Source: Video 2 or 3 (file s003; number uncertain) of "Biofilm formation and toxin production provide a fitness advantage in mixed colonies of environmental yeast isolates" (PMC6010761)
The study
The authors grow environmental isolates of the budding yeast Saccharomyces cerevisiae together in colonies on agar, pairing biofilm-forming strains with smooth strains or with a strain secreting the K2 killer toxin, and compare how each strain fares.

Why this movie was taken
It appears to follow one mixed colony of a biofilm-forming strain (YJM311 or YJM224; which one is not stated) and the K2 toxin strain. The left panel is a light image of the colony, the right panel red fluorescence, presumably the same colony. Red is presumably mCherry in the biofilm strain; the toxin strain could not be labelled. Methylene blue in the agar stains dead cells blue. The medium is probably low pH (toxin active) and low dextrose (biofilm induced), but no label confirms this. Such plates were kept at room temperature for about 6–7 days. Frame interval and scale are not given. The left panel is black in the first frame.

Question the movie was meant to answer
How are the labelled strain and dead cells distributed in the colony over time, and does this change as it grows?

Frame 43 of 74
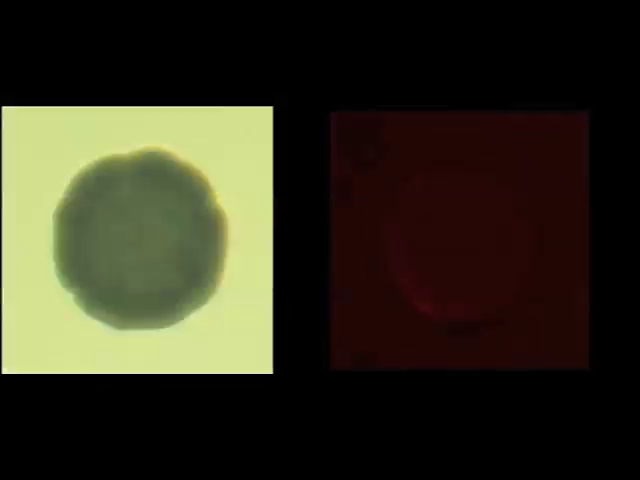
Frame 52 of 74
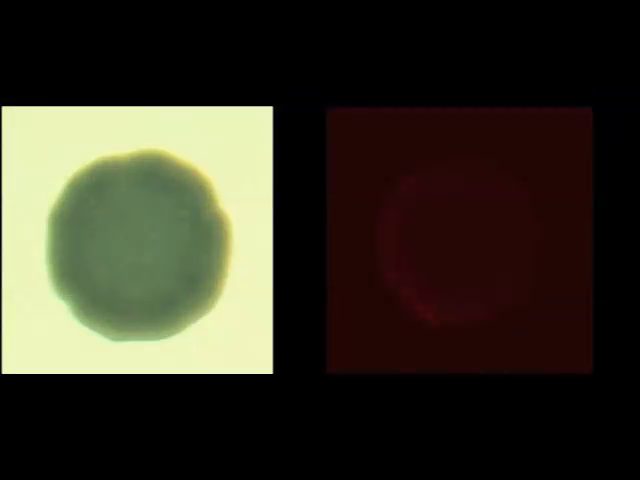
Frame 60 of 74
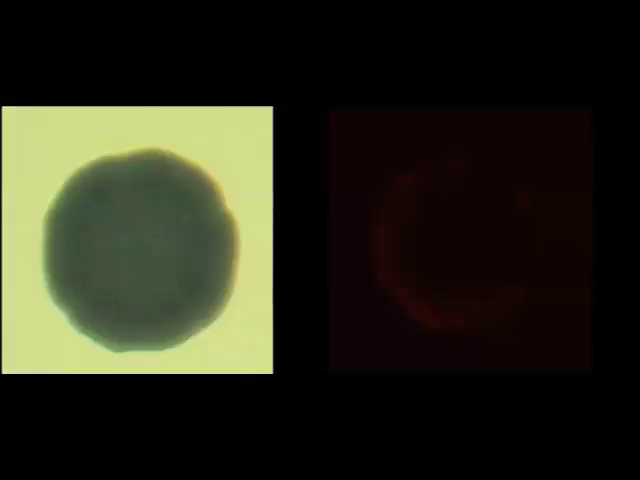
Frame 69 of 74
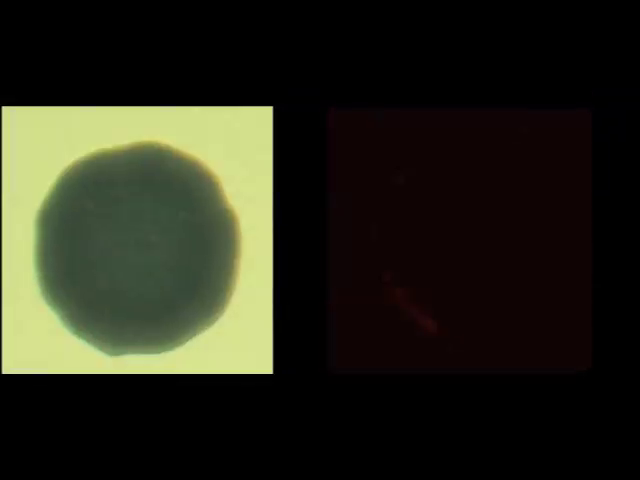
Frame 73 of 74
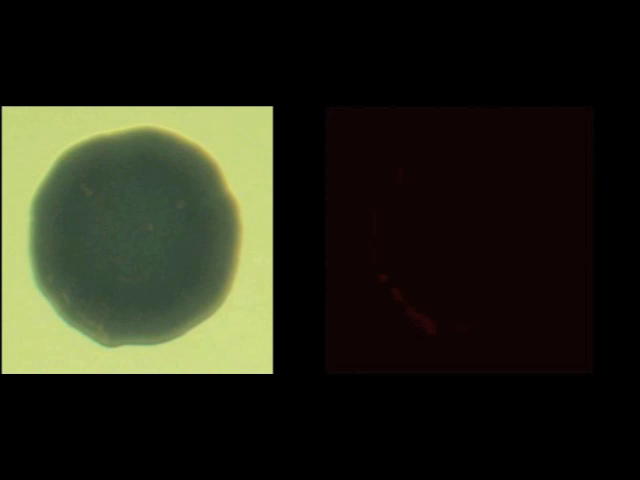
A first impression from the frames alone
The labelled patch may fill one lobe, with its bright end at a corner in the colony outline. The light view shows a lasting corner where a flattened stretch of margin meets the neighbouring curve, and a small notch farther along the same side that slowly fills. When each panel is placed relative to its own colony centre, the brightest end of the mCherry arc points in nearly the same direction as the corner (by eye at frames 39 and 73), and early on the arc lies mostly between corner and notch. In other microbial range expansions, sector boundaries can show as kinks where neighbours spread at different rates or interact. The corner could therefore be a visible boundary between biofilm and toxin strains, which would let the unlabelled strain be placed from colony shape. The notes linked the lobes to lineages but not to the labelled patch. This assumes both panels share orientation, and the match is by eye.

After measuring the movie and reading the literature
Glowing colony edge is probably unlabelled single strain
A faint red arc does lie 6 to 15 degrees from a corner in this yeast colony's outline, but the paper's supplement lists a movie that matches this one as the toxin strain growing alone without a fluorescent label, so the corner is very unlikely to mark a border between two strains.

The reader saw a red arc at one side of a yeast colony end near a corner of its outline, and proposed that the corner is the border between a labelled biofilm strain and an unlabelled toxin strain. The test that would settle this, typing cells on both sides, cannot be run here, and the two panels could not be registered in this movie.

The features exist. The arc's brightest point stays at 240-252 degrees in 11 of 11 frames, 6-15 degrees from the corner, and the bright part lies between that corner and a notch that fills. The match says little, however. Another corner is nearer in 6 of 11 frames, and the named corner is the sharpest in only 4 of 11. A random direction lies within 12 degrees of some corner 74% of the time. Red does not follow curvature (r = 0.06), and its tail passes the notch and becomes a nearly full ring at frames 63-67.

The main point is what the colony is. The supplement lists YJM224 alone, K2 alone 'not marked with fluorescence', and the mixture. Assigning files to legends is inference, but 3 of 3 movies fit in order: a red wrinkled biofilm, this smooth dark-centred disc, and a blue-stained colony with red folds and the described top-left escape. Pure K2 looks like this movie in Figures 2b and S7B. Colony-body red is 0-11 levels above background here, against 43-74 in the two others, with unknown display scaling. The paper says toxin strains could not be marked. So there is very probably no mCherry strain here and no strain border to read. Scalloped margins appear in 3 of 3 pure K2 colonies on the same medium, which meets the spirit of the reader's own refutation test.

What the arc is remains untested. Autofluorescence, dye fluorescence or scatter at the rim are the likely kinds. Against a purely trivial account, the same sector grows brighter in the light panel, from 5% at frame 39 to 12% at frame 74, beside flat agar. That points to a local difference in thickness, slope or dye, and leaves a small chance of a variant lineage.

Nearest work opened: killer-strain boundaries with labels (PMC8730724) and red autofluorescence of unlabelled Candida colonies (PMC10969471). Neither describes this arc. The narrow lesson is that one colony, probably unlabelled, still shows a faint red rim in this study, so faint red alone should not be read as the biofilm strain.

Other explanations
1) mCherry biofilm sector bounded by a corner (about 2%). For: peak 6-15 deg from the corner in 11 of 11 frames. Against: VS2 legend, no wrinkling, body red 0-11 levels, no curvature correlation, another corner nearer in 6 of 11. 
2) File order swapped, or a mixed colony with few labelled cells (about 3%; overlaps rival 1). For: matching is inferred. Against: 3 of 3 movies fit their legends in order. 
3) A K2 variant lineage or contaminant in that sector (about 5%). For: lopsided persistent arc; light-view excess growing from 5% to 12%. Against: gradual edges, tail and late ring beyond the sector, one colony. 
4) Optics or rim topography: reflection, oblique excitation, a thinner or steeper rim (about 45%). For: rim-bound, and brightness in both panels. Against: no lower-left excess in s002 or s004, though mCherry and folds could mask it. 
5) Autofluorescence or methylene blue fluorescence of rim cells (about 45%). For: near-full ring at frames 63-67. Against: lopsided; no spectral or dye-free control. 
The split between 4 and 5 is a guess; no test here separates them.

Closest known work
PMC6010761 (opened): the source; same movie, whose legend appears to state that the colony is unmarked K2. It does not describe the arc. PMC8730724 (opened, passages): nearest for the proposed mechanism; labelled K1 and K2 killers on agar, with depleted halos at boundaries. It differs in having two labelled strains and no inference from outline corners. PMC10969471 (opened, passages): red/orange autofluorescence of Candida colonies under 405 nm light, varying within colonies and attributed to porphyrins. It shows that unlabelled yeast colonies can glow red, but in another genus, medium and excitation. PMC6513619 and PMC4263361 (search abstracts only): front pinning in bacteria; FLO11-dependent irregular yeast colonies. What is left as new: only an unexplained faint rim arc in one unlabelled colony.

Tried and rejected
Red against curvature: no relation. Chance proximity to a corner: high. Outline registration of the two panels: works in s002, fails in s003 and s004. Automatic red masks fail from about frame 57, so late centres were set by hand and late angles may be off by several degrees. Rim octants for a common illumination direction: none in s002/s004, but the s003 octants also fail at frames 60-74, so that comparison is weak. Uneven agar lighting as the cause of the light-panel excess: rejected at frames where agar is measurable, since it is flat within about 2%; at frames 66-70 the panel edge spoils the agar value. An earlier draft gave 3-18 deg for peak to corner and 17-33 levels for the arc; a check corrects these to 6-15 deg and 24-34 levels.

